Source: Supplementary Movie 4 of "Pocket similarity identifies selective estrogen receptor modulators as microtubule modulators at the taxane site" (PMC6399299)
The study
The authors use a computer comparison of drug-binding pockets to choose selective estrogen receptor modulators (SERMs), then test in cells and with purified tubulin whether these compounds act on microtubules, and what they do to cell growth and survival.

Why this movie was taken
It is one of a set of live recordings of hTERT-RPE1 human epithelial cells, each given a different compound or the solvent DMSO. Here the cells received 50 µM 5C6, a tamoxifen analogue. Drug and YOYO-3 dye were added 20–30 min before the first frame. YOYO-3 (expected in the red channel) is used to mark dead cells. The instrument (IncuCyte Zoom, 10× objective) also records green fluorescence; the paper does not say what green reports in these cells, so its meaning is unsure. Single panel, 1.70 × 1.27 mm; scale bar 300 µm. The printed clock runs from day 0, 0:00 to day 2, 4:00 (52 h) in 14 frames, which works out at about 4 h apart if evenly spaced.

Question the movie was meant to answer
Do cells in this compound grow, stop growing or die over about two days, and if anything changes, when?

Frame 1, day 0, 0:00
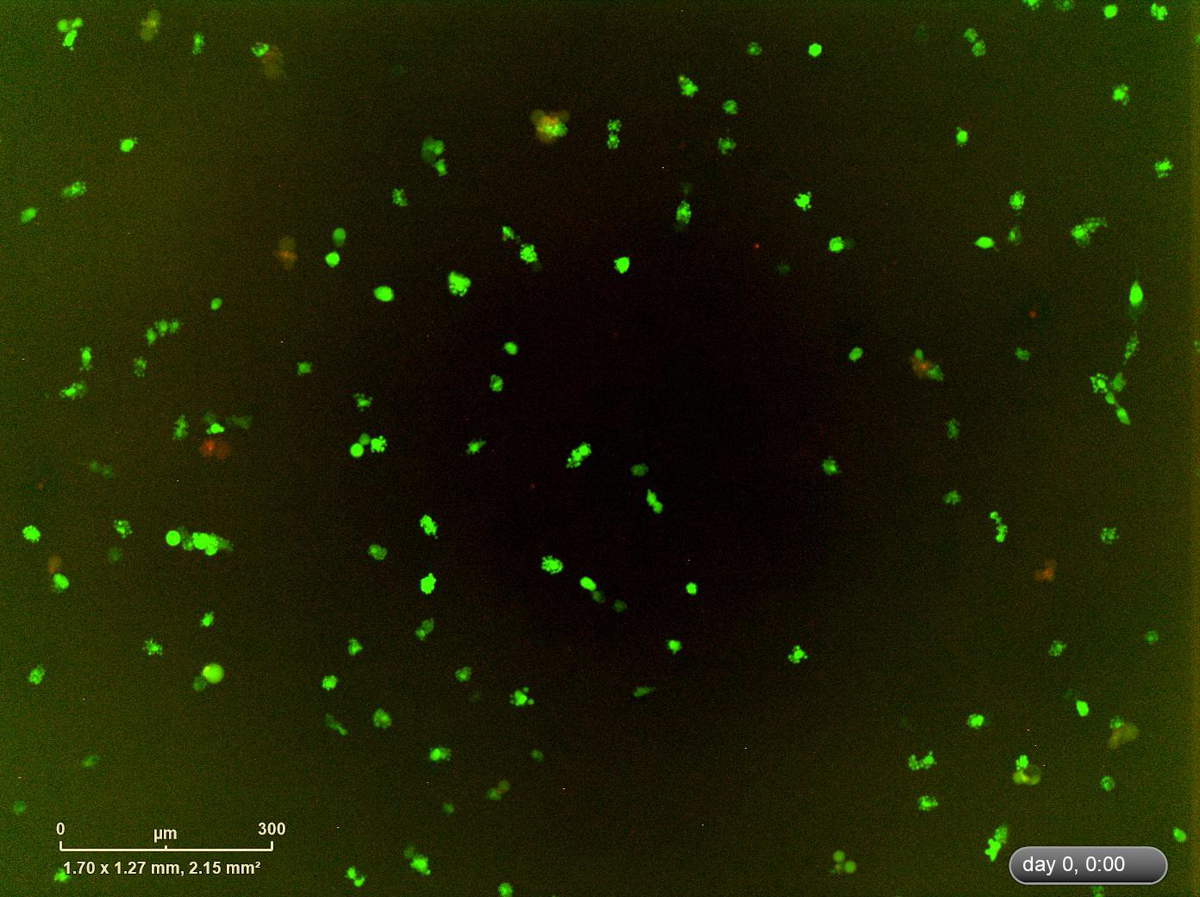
These are hTERT-RPE1 cells, telomerase-immortalised retinal pigment epithelial cells that normally lie flat, crawl and divide about once a day. Their actin cortex and adhesions hold them spread, while microtubules organise transport and build the mitotic spindle. The experiment asks what 50 µM 5C6 does to their growth and survival. Microtubule disruption alone would typically arrest cells in mitosis over hours. Tamoxifen-like cationic amphiphiles at tens of micromolar can also damage membranes and mitochondria and kill much faster. YOYO-3 cannot cross an intact plasma membrane, so it should light up DNA only once that barrier fails.

The population already looks badly stressed. Nearly all the green cells are compact, mostly 18–36 µm across, and many have knobbly, lobed outlines that suggest blebbing; almost none has the spread form of healthy RPE1. Yet only about one in ten carries clear YOYO-3 signal, so most have probably not yet become permeable. The drug went in 20–30 min earlier, so this is not an untreated baseline. In the companion DMSO movie most cells are spread or elongated at the same clock time, so the drug has probably contracted these cells within half an hour. Green fills whole, growing cells there too, so it is probably a general cell label and not drug fluorescence, though its identity is unknown and its brightness is not proof of viability.

Mitotic rounding would not explain so many irregular cells at once. Microtubule damage in interphase could contribute, since in other cells microtubule drugs free GEF-H1 and cause RhoA-driven contraction (PMC13559774) or blebbing (PMC7339229).

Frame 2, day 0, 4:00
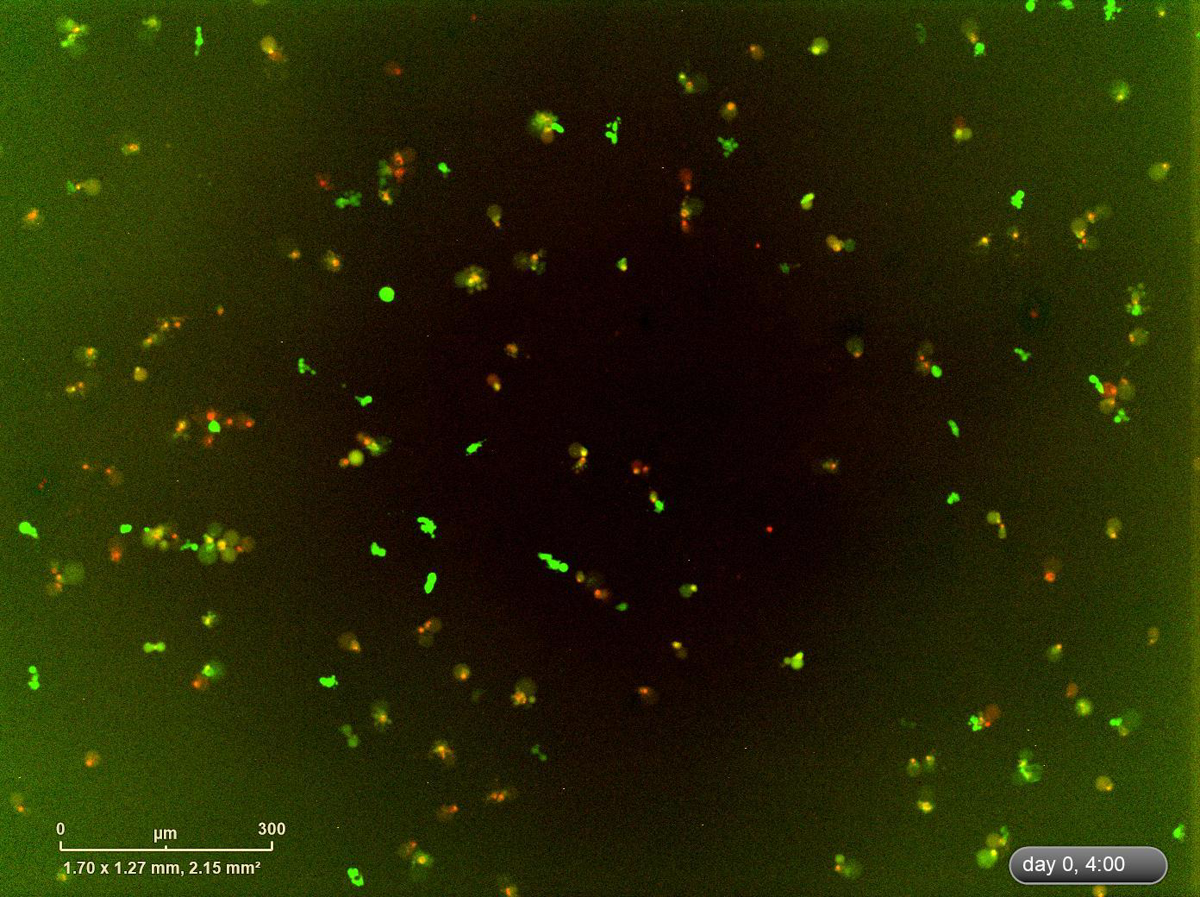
Most cells lose their plasma-membrane barrier within these four hours. Where green, knobbly cells stood, about three quarters now carry YOYO-3, mostly as a small, concentrated spot that is probably a shrunken nucleus, while their green signal has dropped. That paired change fits dye entering as a soluble green label leaks out, though what green reports remains unknown. Many also bear pale, rounded balloons beside the spot, suggesting that membrane has swollen away from a weakened cortex as ion and water control failed, a necrotic ending that can also follow apoptosis.

Roughly a quarter still lack clear YOYO-3, most of them bright green. They have changed from knobbly to smoother, lobed or short elongated shapes but have not spread, so they are probably intact yet still stressed.

Failed mitosis cannot explain this pace: with about a day-long cycle, only a minority would reach division in four hours. Direct membrane, lysosomal or mitochondrial damage by the drug is likelier, though untested here; tamoxifen itself makes phosphatidylcholine vesicles leak rapidly (PMC10058083).

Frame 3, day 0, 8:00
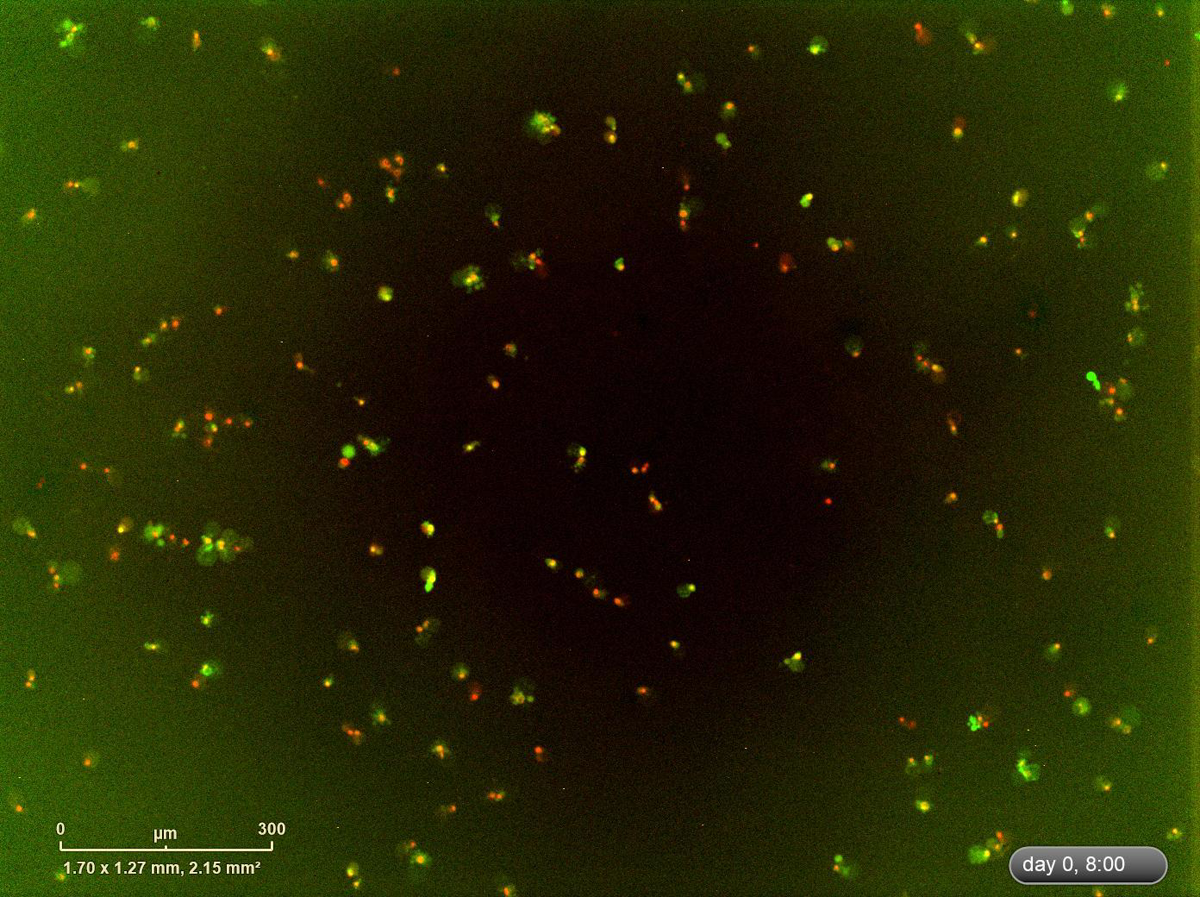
The cells that held out past four hours now fail too, so killing is close to complete by eight hours. Almost every bright green cell has lost most of its green and gained a compact YOYO-3 spot in the same place. One elongated cell left of centre has taken up YOYO-3 and put out a pale balloon, yet its body stays bright green, so dye can enter without the green material leaving at once. Only a few strongly green cells or fragments remain.

Several faintly green cells that lacked YOYO-3 at four hours have also become positive, so low green did not by itself mean the label had leaked; those cells were probably intact low expressers.

The delay among survivors probably reflects differences in drug uptake or tolerance rather than resistance. No cell spreads or visibly divides, and the earlier dead stay in place, their nuclei still stained. Many newly dead cells show smaller balloons than the first wave, perhaps because they swelled less or their balloons had already collapsed between frames.

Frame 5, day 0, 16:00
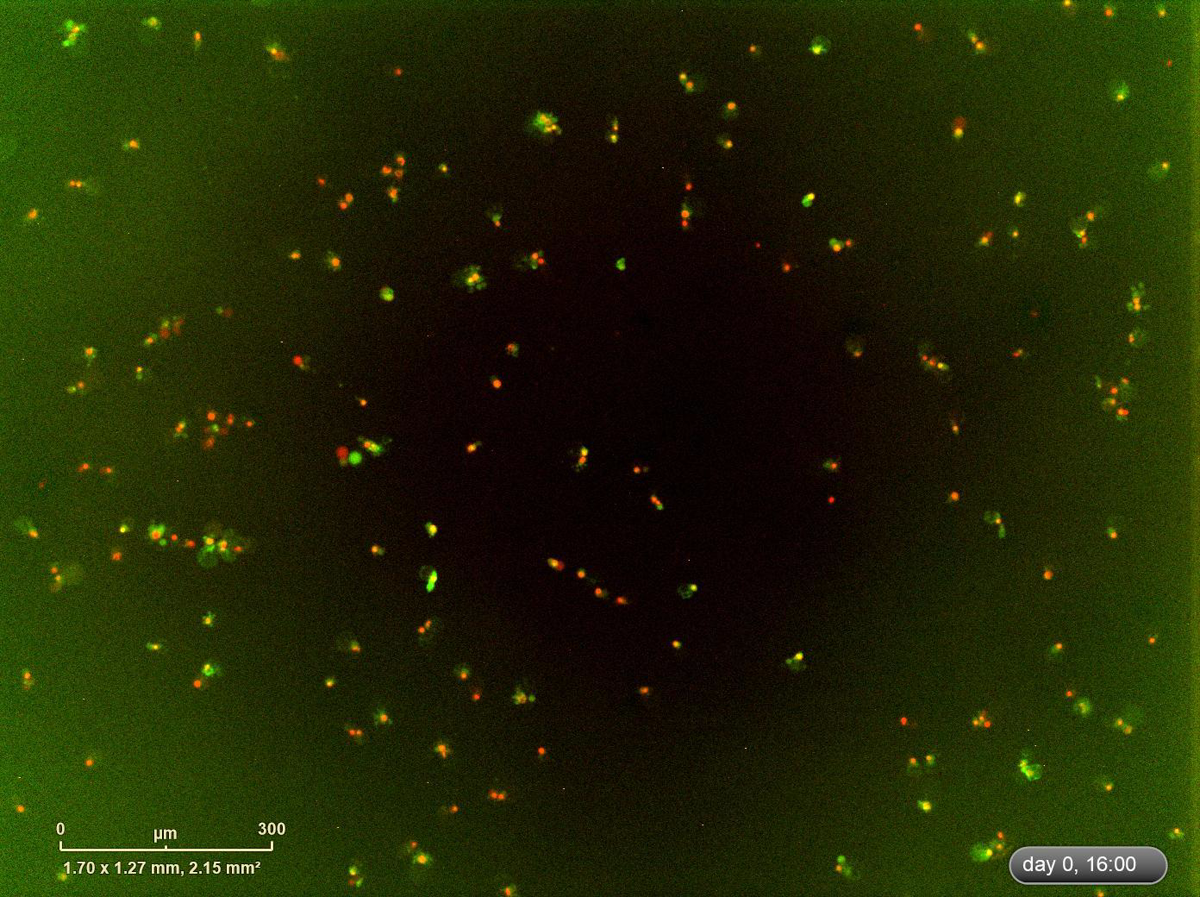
The killing has essentially finished, and most of what follows is the decay of dead cells. A few late failures come first: by 12 hours the brightest green cell near the edge of the field has collapsed into a YOYO-3-positive spot with a small green fragment, and by 16 hours the stained part is no longer there, so it probably came loose. Another bright cell has also collapsed into YOYO-3-positive remains.

Among cells that were already permeable, nuclei grow somewhat brighter with YOYO-3 while residual green declines, as expected if condensed DNA keeps binding dye as soluble protein drains. Some diffuse YOYO-3 clouds shrink to compact points by 12 hours, perhaps as nucleic acid outside the nucleus disperses or degrades. At least one corpse toward the left goes the other way, its compact spot becoming broad and dim, an early sign that DNA packing can loosen.

A few green bodies persist almost unchanged, but most carry YOYO-3 in or directly beside them. The elongated one has held a stained region within its bright green body for eight hours. They are therefore more likely dead cells or sealed blebs with trapped protein than survivors. I see no spreading, migration or division, so there is no sign of recovery.

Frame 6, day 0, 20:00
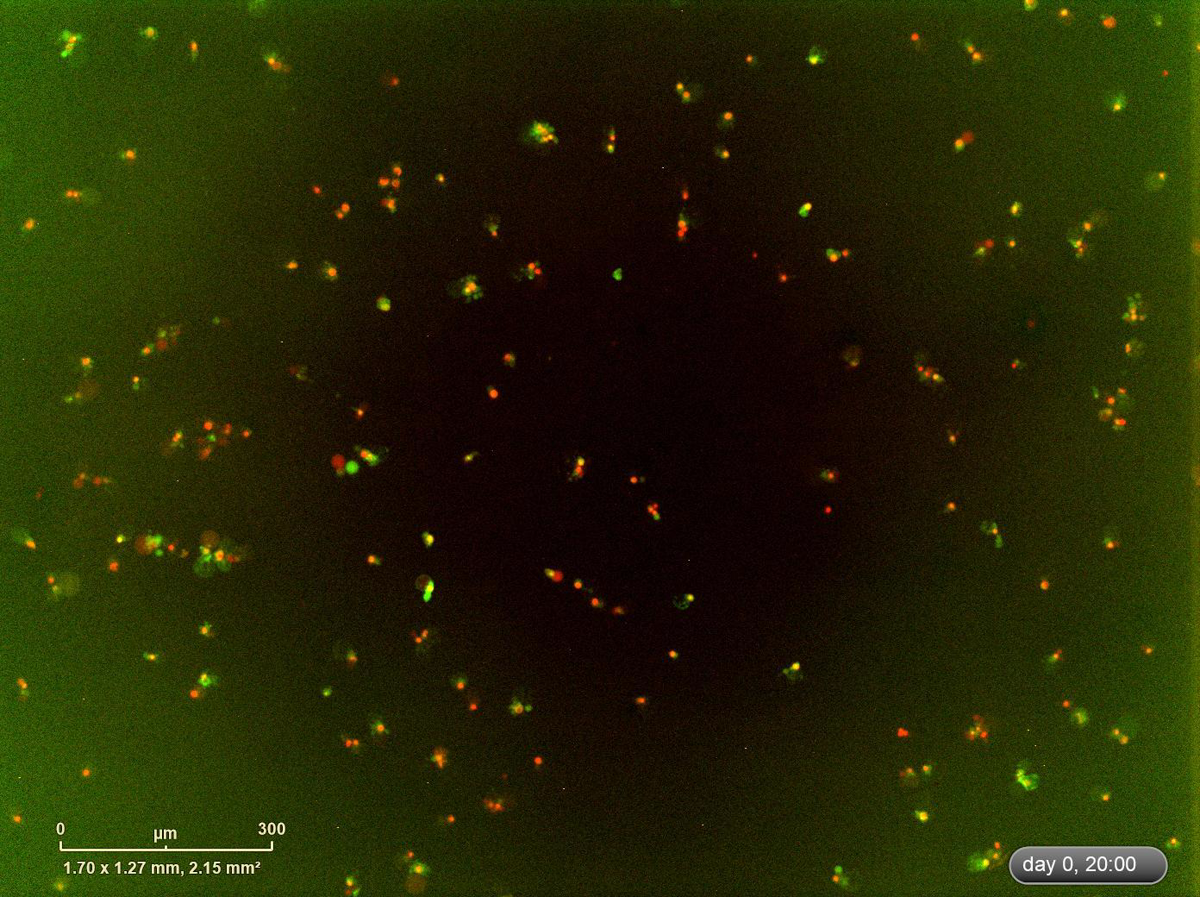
Dead cells keep breaking down, and in a few the DNA now seems to be escaping from the shrunken nucleus. In the paired clumps toward the left edge, compact YOYO-3 spots give way to broad, dim YOYO-3 balloons, and similar ones appear in a few cells near the lower edge. A lone cell nearby loses its strong spot and leaves only a faint smear. Neighbouring nuclei stay sharp, so a general loss of focus does not explain this.

Probably the nuclear envelope and chromatin packing fail, and nucleases loosen the DNA so that it spreads into the swollen membrane around it. That the stain keeps a rounded edge suggests the balloons still hold large molecules even though the dye can enter. This is a late, uneven step, hours after permeabilisation, and not a new wave of killing.

Most other remains are unchanged, including the few bright green bodies. Still no cell spreads, crawls or divides.

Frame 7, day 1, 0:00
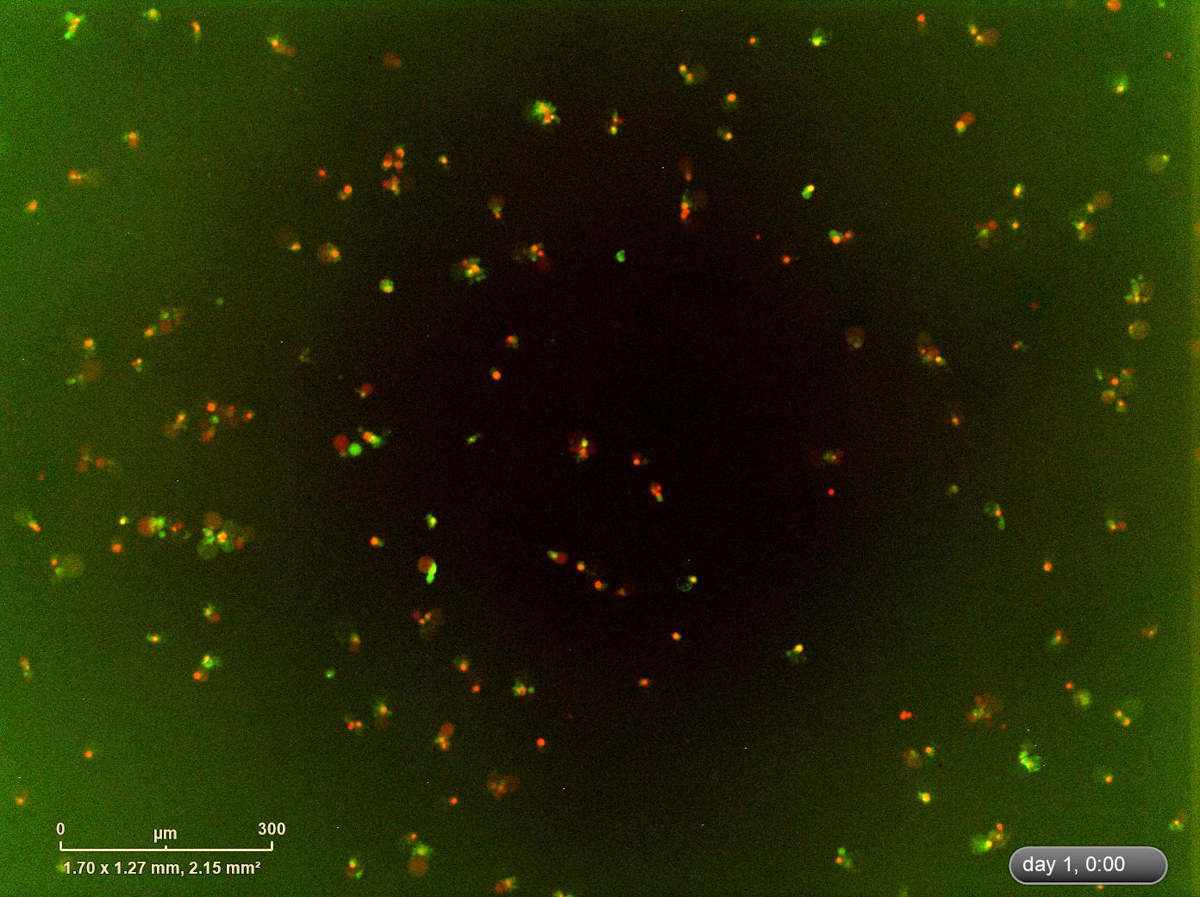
DNA release is now spreading through the dead population. What was a late step in a few corpses at 20 hours now appears in many more, scattered across the field. Several remains in the upper left, near the lower edge and toward the right gain broad, dim YOYO-3 balloons, either around a persisting compact spot or in place of it. Lower left of centre, a pale balloon attached to a bright green body fills with YOYO-3, as if DNA has moved into membrane already swollen beside it.

Chromatin is probably loosening as nucleases and proteases act, then diffusing into the old blebs. In remains where the spot simply becomes wider and dimmer, the nucleus itself may be swelling. A few others lose their strong spot and keep only a faint remnant, perhaps because their balloons no longer hold DNA.

Many nuclei stay compact, so decay remains asynchronous. Bright green persists beside the newly filled balloon, so green alone is poor evidence of life. After a full day, I see no spreading or division.

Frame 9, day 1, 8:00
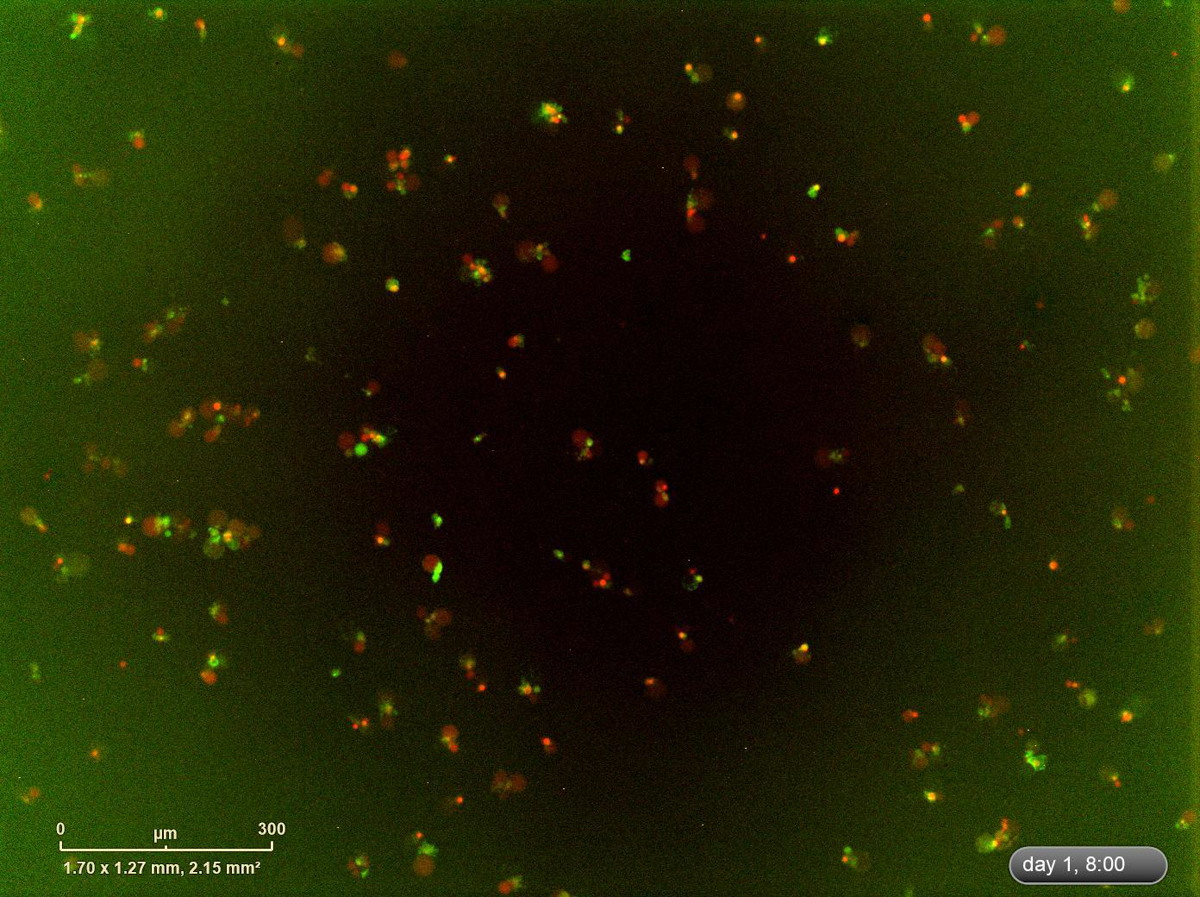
The dead cells keep releasing nucleic acid from their shrunken nuclei, and this asynchronous decay now reaches corpses that were still compact at 24 hours. By 28 hours, the remains just right of and below centre have gained rounded YOYO-3 balloons, and another corpse left of centre has gained one above its spot. By 32 hours a corpse near the upper edge and two below centre have followed, their spots becoming broad and dim or sprouting a balloon.

In several of these I saw no pale balloon beforehand, so not all the nucleic acid need be filling old blebs; some nuclei or membranes are probably swelling now, as degraded chromatin loosens and draws in water. The containers are not permanent: beside one small green body below centre, a YOYO-3 balloon fades away, probably by rupture or leakage.

The few bright green bodies barely change. I see no spreading or division, hence no surviving clone growing out.

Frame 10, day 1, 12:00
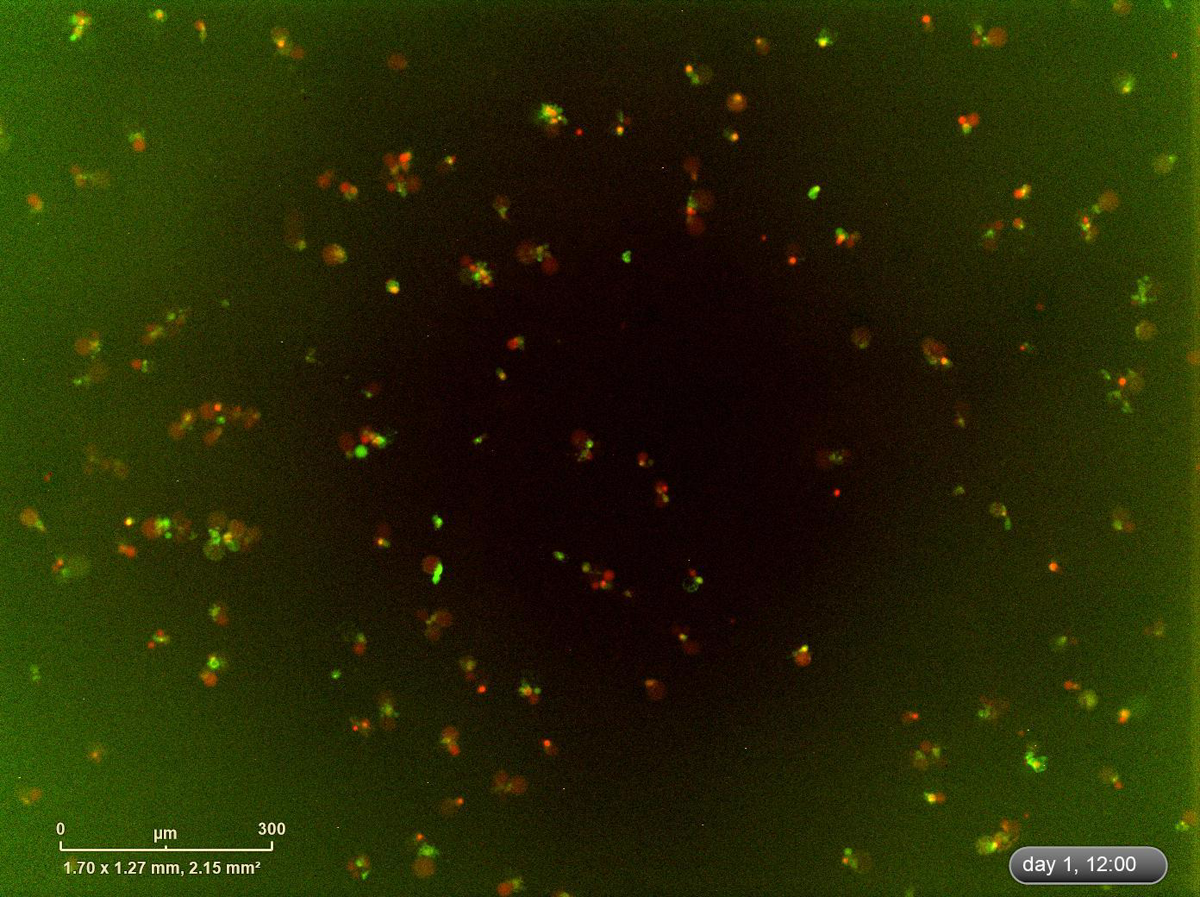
The dead cells are now losing nucleic acid as well as releasing it: some balloons filled earlier are emptying while new ones still form. In the upper left, one large YOYO-3 balloon becomes fainter and stretched, and the balloons of a small group near the left edge fade until mainly weak green remnants are left. Their membranes have probably torn or grown leaky, or nucleases have cut the DNA into pieces small enough to escape or bind little dye. A corpse near the centre also loses much of its compact YOYO-3 signal yet keeps some green, so falling YOYO-3 here means loss of stainable DNA, not recovery.

Elsewhere, a corpse near the left edge and one below and right of centre swap tight spots for broader YOYO-3 bodies, and a clump above centre gains a faint balloon. A compact YOYO-3 body newly beside another clump could be a drifting fragment.

The bright green bodies persist, and no cell spreads or divides.

